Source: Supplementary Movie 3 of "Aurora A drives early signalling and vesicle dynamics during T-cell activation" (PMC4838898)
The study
The authors test what the kinase Aurora A does in T cells when they are activated through the T-cell receptor, using the Aurora A inhibitor MLN8237 and gene deletion, and looking at microtubules, vesicles, actin and signalling.

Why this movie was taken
It is the control for a companion movie of inhibitor-treated cells. A human Jurkat T cell (CH7C17 line) stably expressing EB3-GFP, which marks the growing plus ends of microtubules and is also found in the pericentrosomal matrix, sits on glass coated with stimulating anti-CD3/CD28 antibodies, which allows a synapse-like contact to form. TIRF microscopy shows only about 150 nm nearest the glass. Recording began 3 min after plating; one image every 300 ms, clock 0:00 to 5:06.6 (min:s). Inset, top right: EB3-GFP fluorescence (green) with a yellow box. Main panel: Imaris analysis, with detected EB3-GFP objects as dark green blobs and their trajectories as lines coloured by time (violet early, red late); the full set of lines is drawn in both first and last frames. Scale bar 4 µm.

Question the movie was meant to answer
How many growing microtubule tips are there at the contact surface of a control T cell, and where and how do they move?

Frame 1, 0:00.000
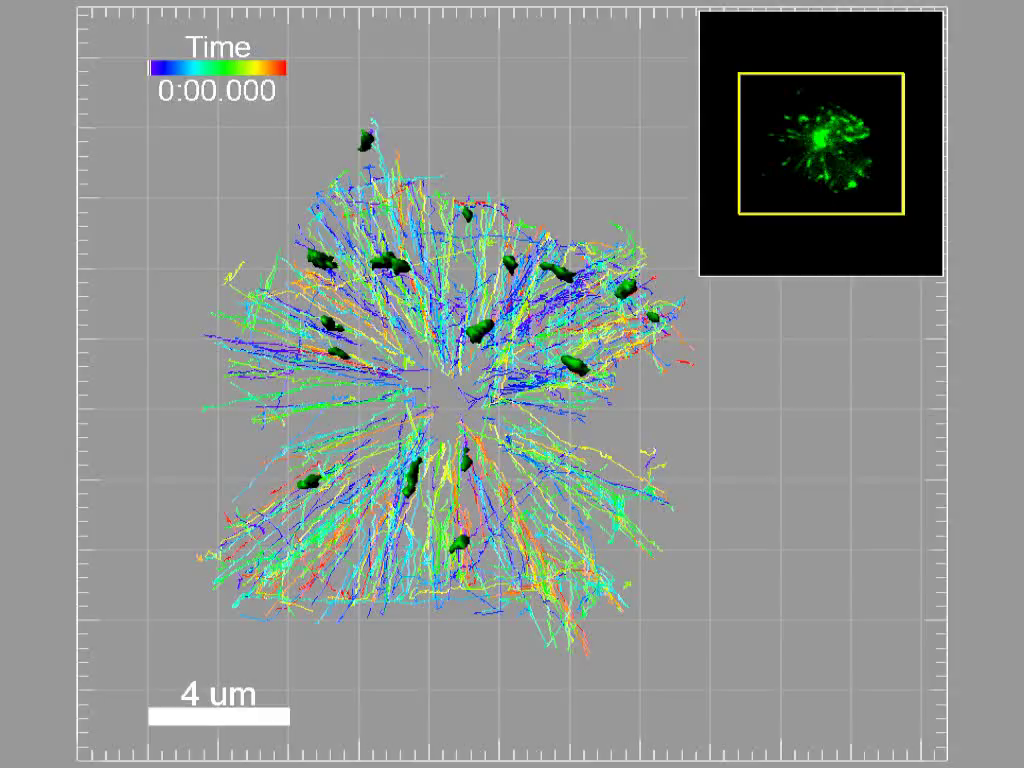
The movie follows a Jurkat T cell building its microtubule array against a surface that mimics an antigen-presenting cell. In T cells generally, receptor triggering brings the centrosome up to the contact, and microtubules radiating from it serve as tracks for vesicles and signalling molecules. EB3 binds the newly added, GTP-rich tubulin at growing plus ends and leaves as the lattice ages, so each EB3-GFP comet marks a tip that is growing, not pausing or shrinking. Aurora A, best known for promoting microtubule nucleation at mitotic centrosomes, is uninhibited here, so this cell sets the baseline for the drug-treated one.

Three minutes after plating, the centrosome is probably already close to the contact: the inset shows one intense EB3-GFP focus, the expected pericentrosomal pool, within TIRF reach of the glass. Comets surround it, many elongated along radii and more crowded on one side of the cell. The analysis picks out about 16 objects now, far fewer than the inset shows. The trajectories summarise the whole recording, so they foretell a radial aster about 14 µm across but say little about this instant. The focus sits about 1 µm from the middle of that aster, toward the crowded side, so the centrosome is not yet centred on the array the full recording draws. The aster's empty centre need not mean no growth there, since comets are hard to separate from the bright focus.

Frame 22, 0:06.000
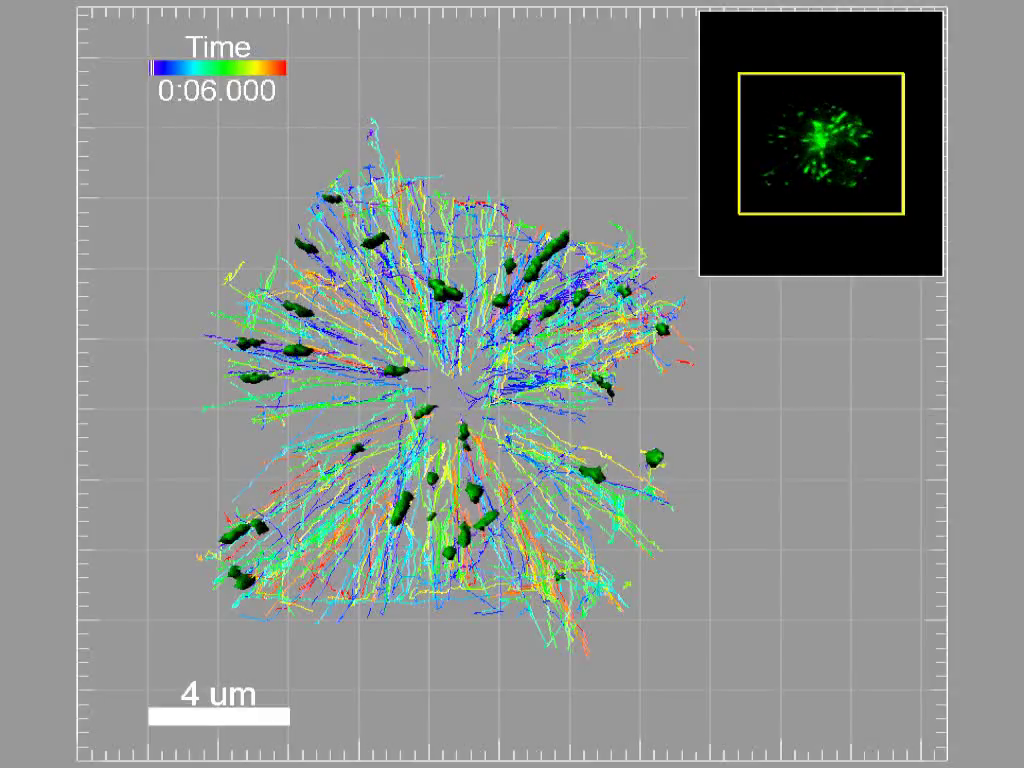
Microtubule plus ends are now growing outward from the centrosomal region in most directions. One elongated comet on the flank advances about 2 µm along its radius in 6 s, roughly 0.3 µm/s, while others manage only half to two-thirds of that speed, so tips probably differ in how fast they add tubulin or in how much the cell edge resists them. Fresh EB3 comets appear close to the EB3-rich focus and shift slowly away from it, supporting the earlier caution about the empty centre. They could be newly nucleated microtubules, regrowth of shortened ones, or tips dipping into the TIRF layer.

At the farthest margin one tip hardly moves, then loses its EB3 signal after about 4 s, consistent with a stall or catastrophe, or with leaving the layer.

Detected tips double from about 16 to about 35, but the fluorescence shows no matching increase: the comets that can be told apart stay near 50 and the total signal falls slightly. The rise is therefore mainly detection, probably because tips already under way at the first image give tracks too short to keep, rather than a burst of growth or a flattening contact.

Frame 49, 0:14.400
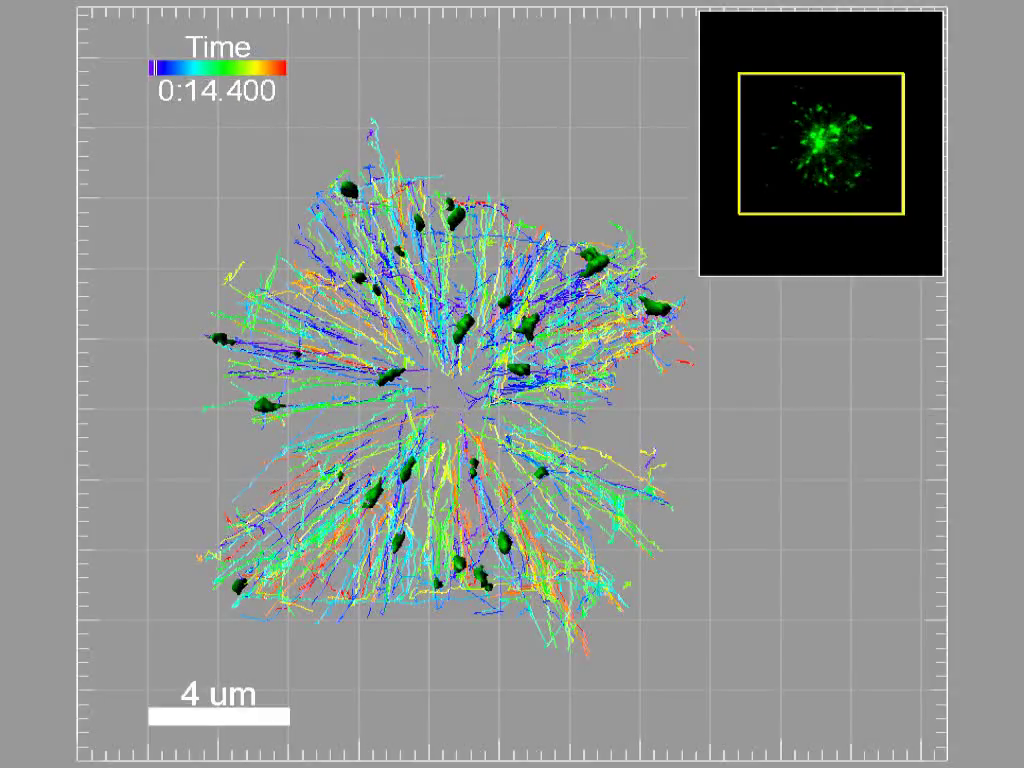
The microtubule array is now turning over with a modest net loss: tips lost at the cell edge are only partly replaced by new ones nearer the centrosome, so detected tips fall from about 35 to 28 and the fluorescence thins slightly. One tip grew along its radius at about 0.3 µm/s, reached the margin and lost its EB3 signal within about a second. Another, on the opposite flank, started at a similar speed but slowed to about half as it neared the edge, while its comet shrank. Slower tubulin addition leaves a shorter GTP-rich cap and so less EB3, so resistance at the edge probably slows tips and favours pausing or catastrophe; in other Jurkat cells on anti-CD3, most tips that reach the periphery pause or stay put while the shaft buckles [PMC7817182]. Bending out of the TIRF layer would look similar. A few margin tips barely moved for several seconds before most vanished.

Not all growth is radial. On the sparser side, one tip runs about 1.8 µm across the radii at 0.23 µm/s, so its microtubule is curved or does not start at the centrosome.

Meanwhile, comets near the EB3-rich focus creep outward at about 0.2 µm/s. The focus has brightened again, so its earlier dimming was probably a fluctuation rather than loss of the pericentrosomal pool.

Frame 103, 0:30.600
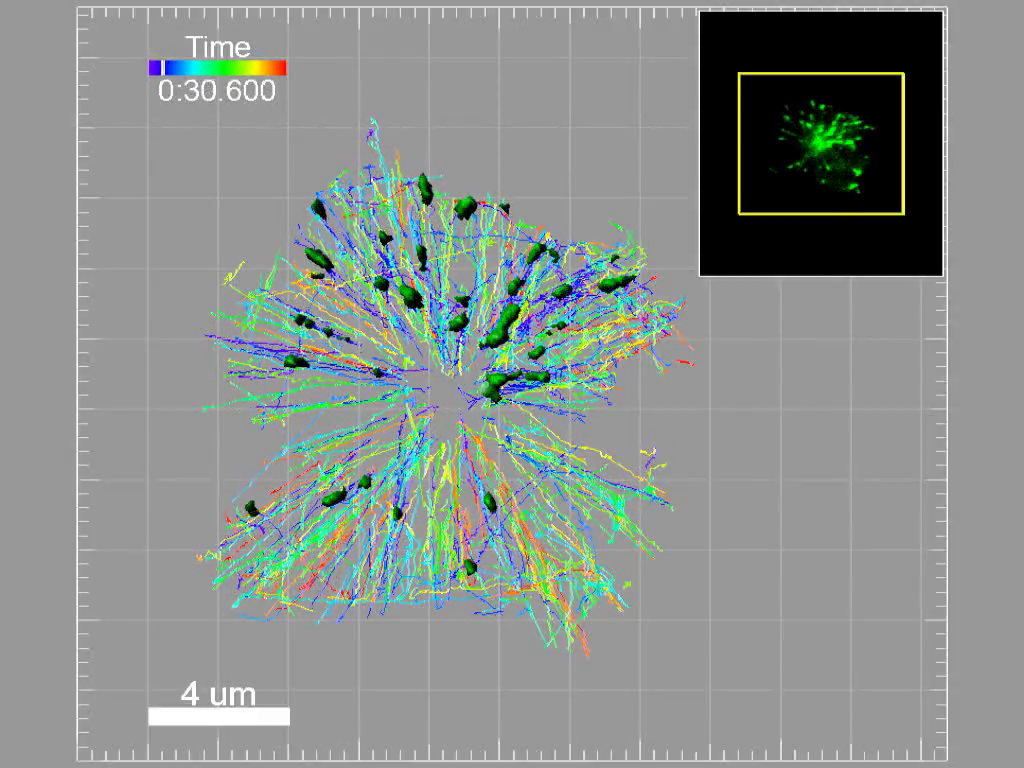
The growing end of the microtubule array has become lopsided, while its centre starts to move the other way. Tips detected on the side of the contact that was already more crowded roughly double to nearly 30, mostly after 23 s, while those on the opposite side fall from about 13 to 6. On the depleted side, two neighbouring tips grew outward at roughly 0.25-0.3 µm/s. The faster covered over 4 µm in 14 s, and both lost their EB3 near the margin by 30 s, with few new comets behind them.

The pericentrosomal focus has shifted roughly 0.5 µm away from the crowded side since about 0:18, while EB3 spots at the margin stay in place, so this is centrosome movement rather than drift. In other stimulated Jurkat cells the centrosome also moves parallel to the surface toward the middle of the contact [PMC6261991].

On the crowded side, EB3 comets keep emerging beside the focus and moving outward, suggesting a local burst of nucleation or regrowth. Tilt of the moving centrosome or closer membrane apposition could also bring more of that side within 150 nm. Detection contributes too, since the inset retains EB3 signal on the sparse side that the analysis misses. Late-coded trajectories there show that growth is not lost permanently.

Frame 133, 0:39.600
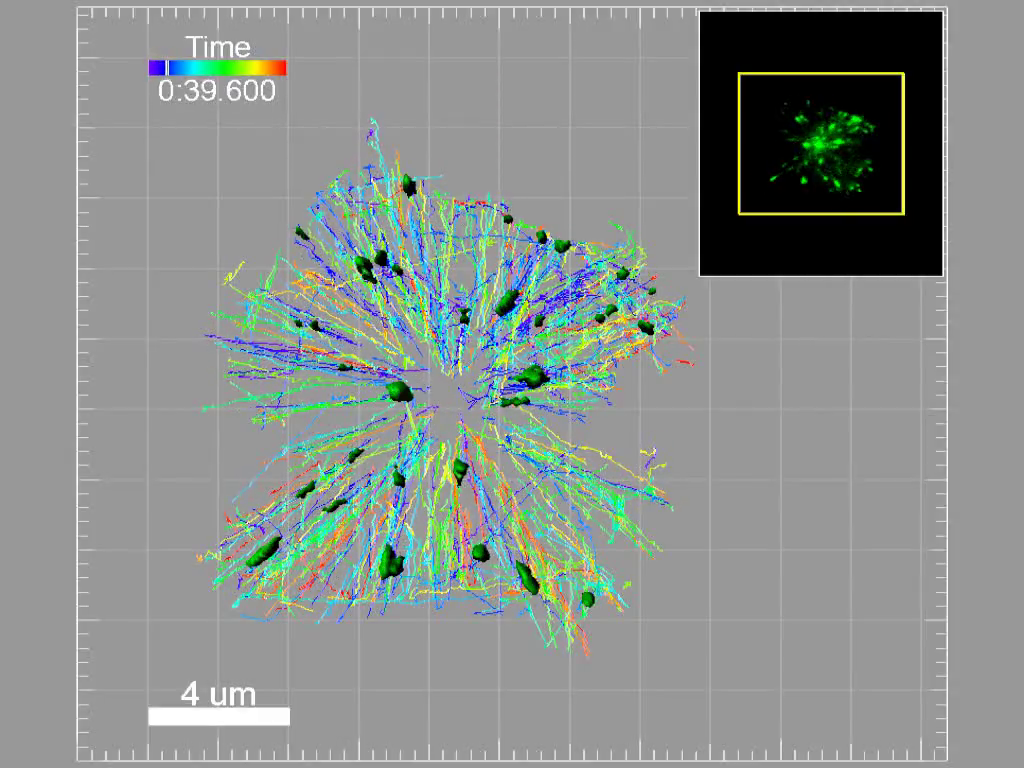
The lopsidedness of the growing array is relaxing. On the previously depleted side, detected tips rise from 6 to about 11, while the crowded side falls from about 28 to 21. The fluorescence itself also shows more EB3 comets on the depleted side, so the recovery is not only better detection.

Part of it comes from persistent growth: one elongated comet advances about 2.4 µm toward the margin at a steady 0.25-0.3 µm/s, whereas another manages only about half that speed. Newer tips emerge beside the pericentrosomal focus, including one on a flank after about 36 s, and move outward at roughly 0.2 µm/s. One comet does the reverse: from about 36 s it moves from mid-radius toward the focus at a similar speed, so its microtubule probably curls back or starts away from the centrosome.

On the crowded side, many tips reach the outer contact, where their EB3 signals shrink or disappear. Crossing the roughly 7 µm radius at these speeds takes 25-35 s, so a cohort born together probably empties one sector as it finishes. The focus meanwhile edges a further 0.2 µm toward the depleted side. A passing burst and a re-centring centrosome could therefore both even out the array, as could a tilt that changes what lies within the TIRF layer.

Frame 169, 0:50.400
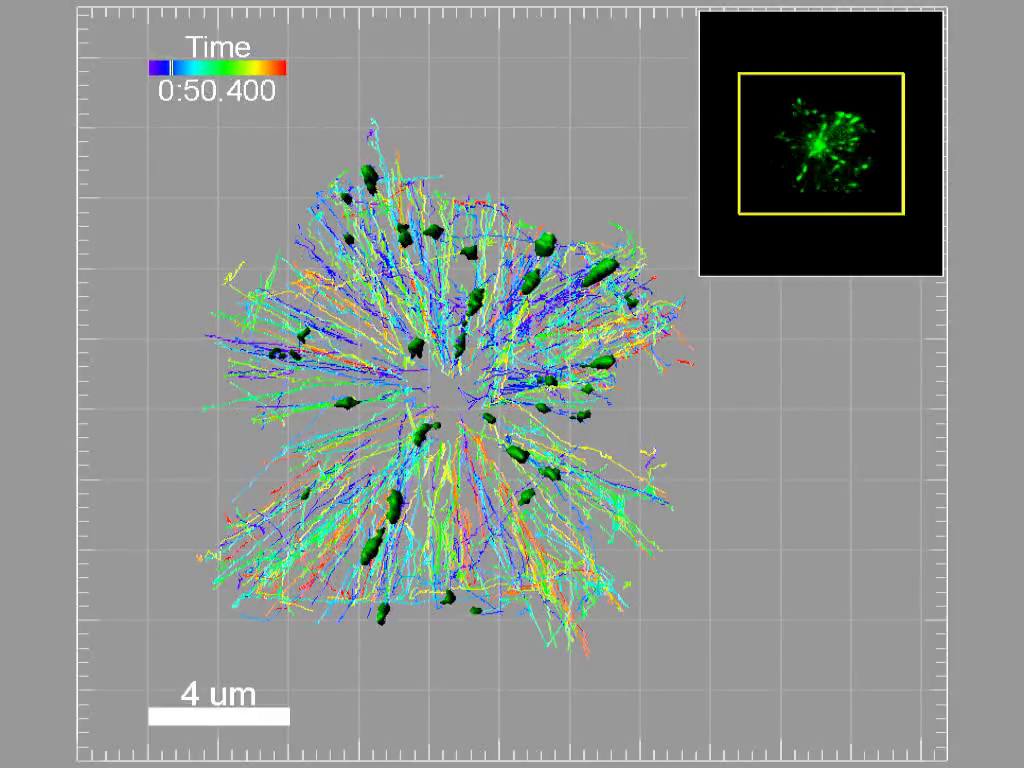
The array keeps its size by replacing one generation of growing microtubules with the next, and its centre settles nearer the middle of the contact. The pericentrosomal focus has moved another 0.3 µm by 0:45, about 1 µm in all at roughly 0.04 µm/s since 0:18, similar to centrosome speeds reported in other T cells (about 0.05 µm/s, PMC6261991). On the formerly depleted side, most tips that had reached the outer contact lose their EB3 signal by 45 s. Total detections dip to about 25, then recover to about 33 as new tips advance behind them. This supports the idea of cohorts emptying and refilling sectors, although focal shifts could contribute. The comet heading inward reaches the focus by 0:44 and merges with it.

One flank that had almost no detected tips near the centrosome now holds four, the clearest moving outward at about 0.28 µm/s. Nearby, two tips follow each other along nearly the same radius at 0.25-0.3 µm/s, perhaps on neighbouring or bundled microtubules.

On the crowded side, a large comet grows at about 0.3 µm/s until 45 s, then barely advances near the margin while keeping EB3 for another 5 s. The edge therefore seems to slow a tip before ending its growth, though overlapping comets could mimic this lingering signal.

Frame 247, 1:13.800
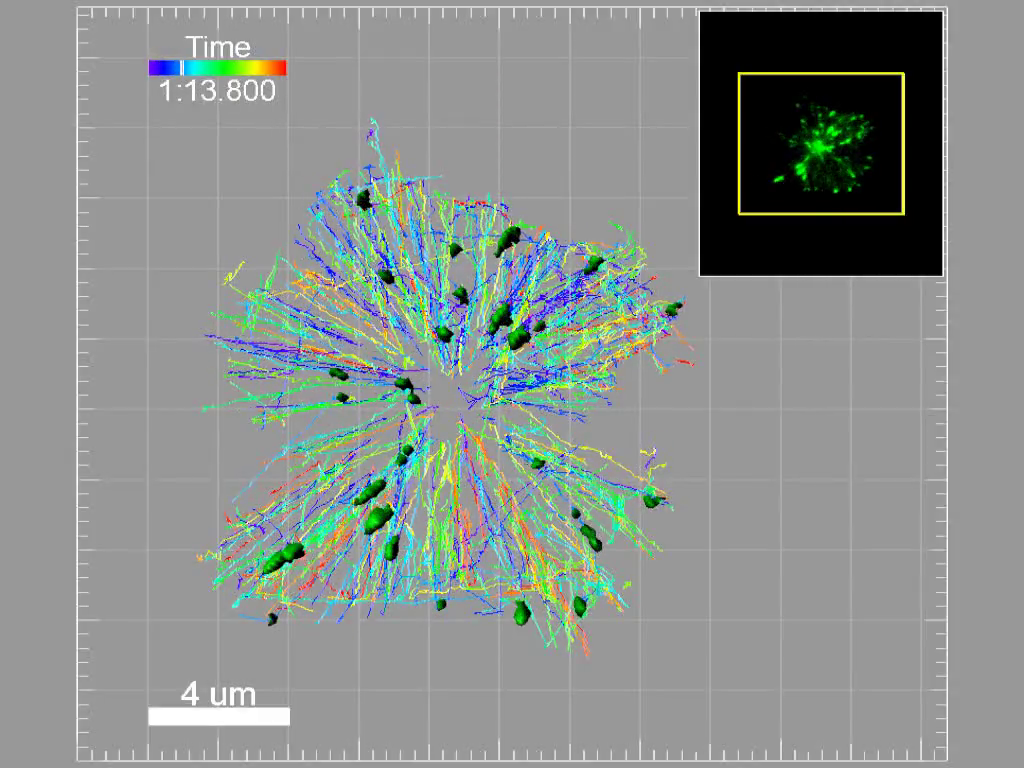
Growing microtubules are repeatedly using the same radial routes, so one sector of the contact empties and refills within about 20 s. In the sector opposite the originally crowded side, two leading tips advance at about 0.33 µm/s, and by 1:02 their cohort has lost its EB3 signal at the margin. Successors follow. One large comet shrinks as it reaches the edge and slows from about 0.35 to 0.1 µm/s, while another holds roughly 0.25-0.3 µm/s behind it. Several more leave the pericentrosomal region after 1:06 at a similar speed. This strengthens the case for edge-induced slowing and for cohort replacement.

These successors could be separate microtubules growing along an existing bundle, or rescued ones regrowing. The sector's EB3 signal is now unusually strong, probably because several tips overlap or lie closer to the glass; a larger detected object need not mean faster growth. Total detections, near 30, are little changed, while new tips appear close to the focus on the neighbouring flank.

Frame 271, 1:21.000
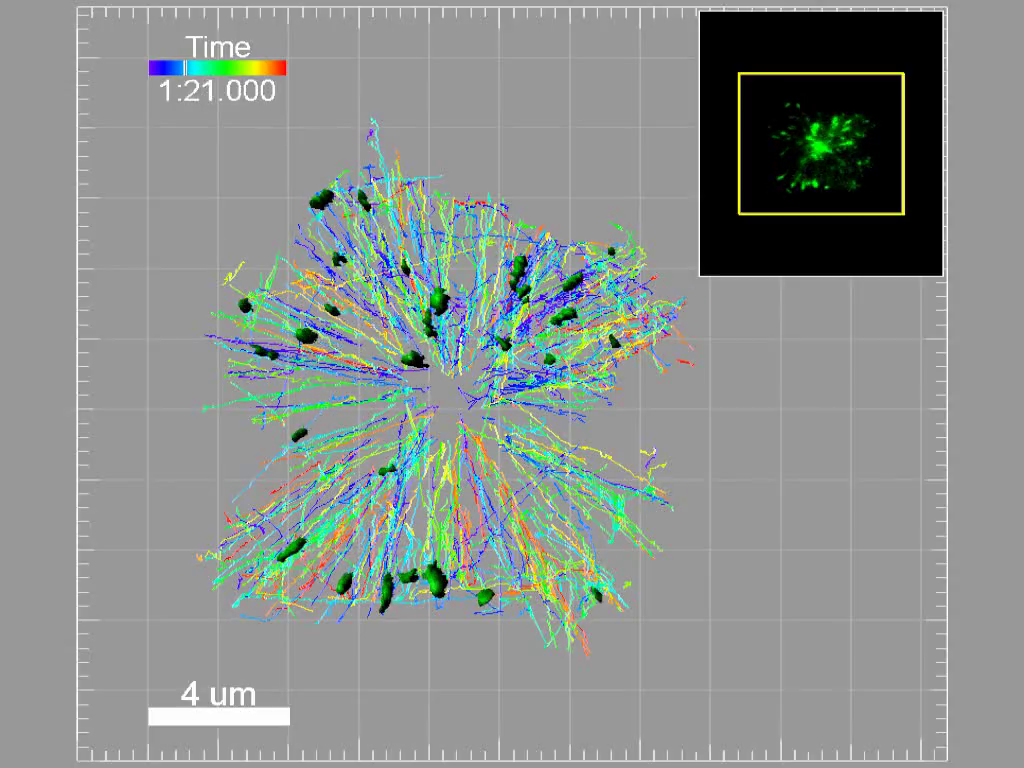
The growing array is rotating its activity around the contact again: one flank of the formerly depleted side drops from seven detected tips to two, while the flank across the centrosome fills, leaving the total at 28 or so. On the emptying flank, one tip hovers about 3 µm from the centrosome for roughly 5 s, then loses EB3 well short of the margin. The edge therefore cannot explain every ending; spontaneous catastrophe or departure from the TIRF layer could.

In the sector that had just refilled, the leading comet shortens and disappears near the edge by about 1:19, while its successor grows steadily at 0.35-0.4 µm/s. Nearby, a large EB3 object stays almost still by the margin for about 4 s. This complicates my earlier link between slowing and EB3 loss, unless several tips overlap there.

On the filling flank, tips advance at 0.2-0.3 µm/s, and another emerges beside the pericentrosomal focus after 1:17, moving more slowly.

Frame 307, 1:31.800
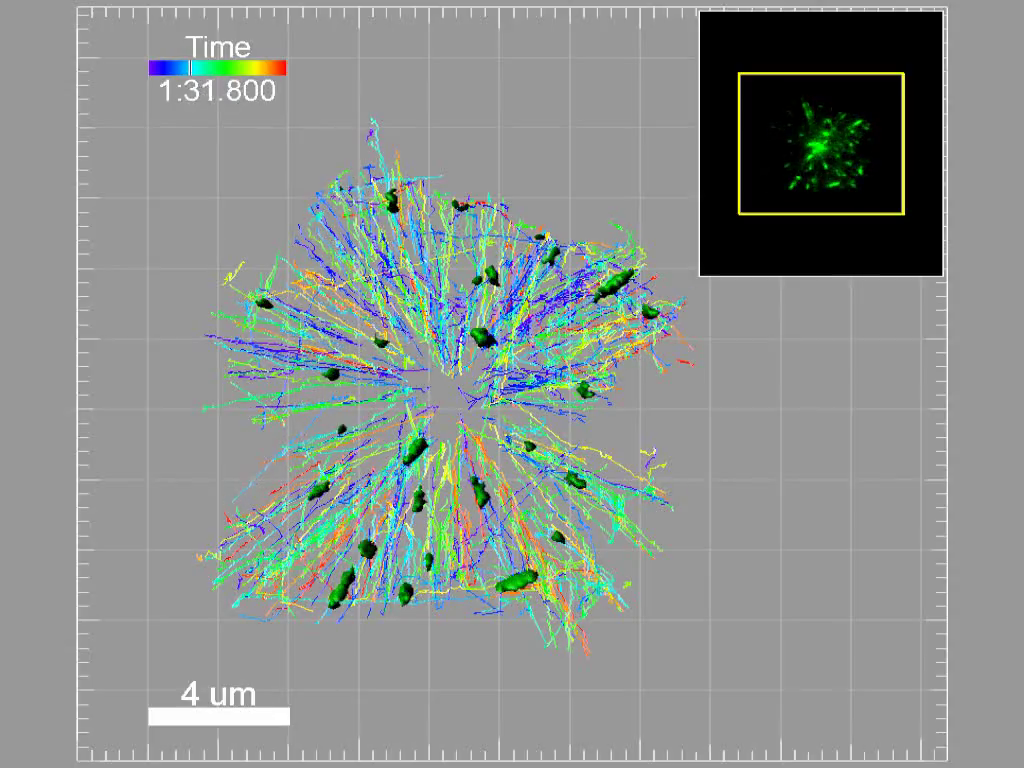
The array is shifting its growth back across the centrosome. Detected tips on the originally crowded side fall from about 19 to 13, while the opposite side rises from 9, mostly near the margin, to 13 spread along the radii. The total, about 26, barely changes.

In the refilling half, tips near the pericentrosomal focus creep outward at 0.1-0.2 µm/s, one with a successor on nearly the same route. Farther out, a comet advances about 1.8 µm toward the edge at 0.25 µm/s.

At the margin, a large EB3 object moves sideways along the edge, at about 0.25 µm/s after 1:26, and ends elongated in that direction. The edge can therefore probably redirect a microtubule as well as slow or end its growth, although successive arrivals could mimic this.

Across the centrosome, a blob resolves into several comets advancing at about 0.2 µm/s, confirming that large objects can be overlapping tips. Most drop out of detection after 1:30, but EB3 persists there in the inset, so the loss of growth is overstated.

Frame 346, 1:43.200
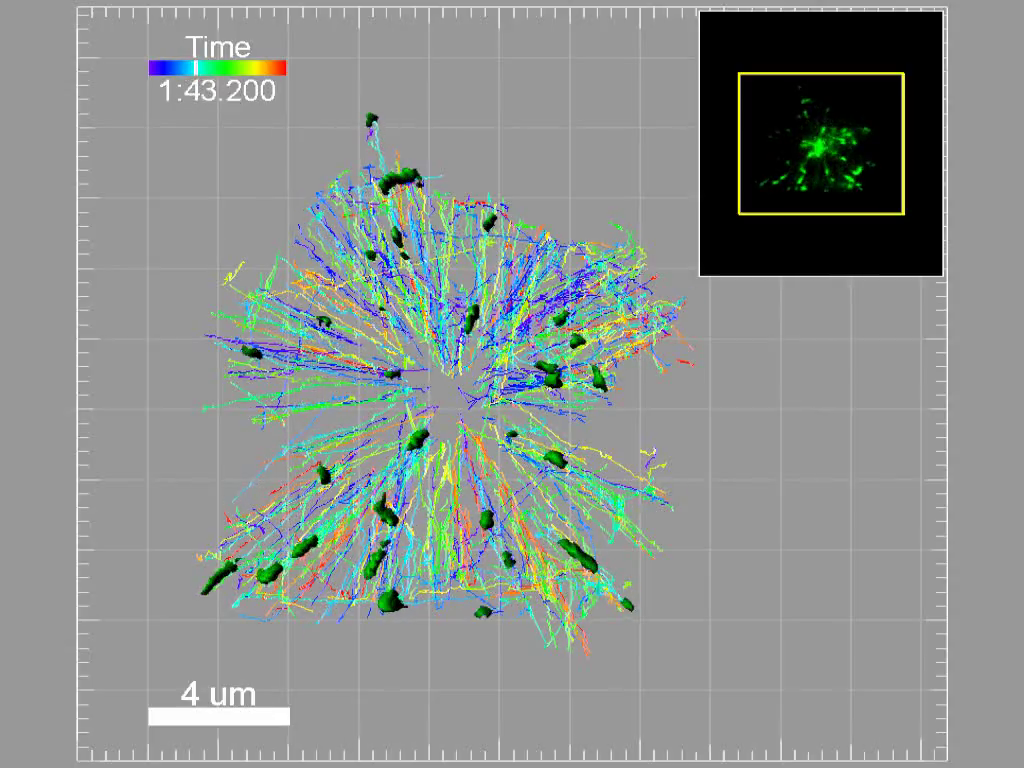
Growing microtubules are exploiting the cell edge in several ways. In the half that had just refilled, the large EB3 object continues sideways along the margin, covering about 1.6 µm by 1:36 at nearly 0.4 µm/s, which strengthens the case for redirection. It then merges with arriving tips, resolves into four small comets by 1:41, and most of these vanish.

Across the centrosome, one tip enters a narrow outward extension beyond the neighbouring tracks, probably a small membrane protrusion. It advances at about 0.3 µm/s, then almost stops near the end but keeps EB3 for several seconds. At the base of that extension, another comet moves along the edge at roughly 0.2 µm/s and becomes elongated in that direction, though overlapping tips could contribute.

Slowing is not inevitable. On another flank, a tip speeds up from about 0.2 to 0.4 µm/s and reaches the outer contact with a long comet, consistent with a longer GTP-rich cap. Followers trail it, while new tips near the centrosome bring total detections to about 31.

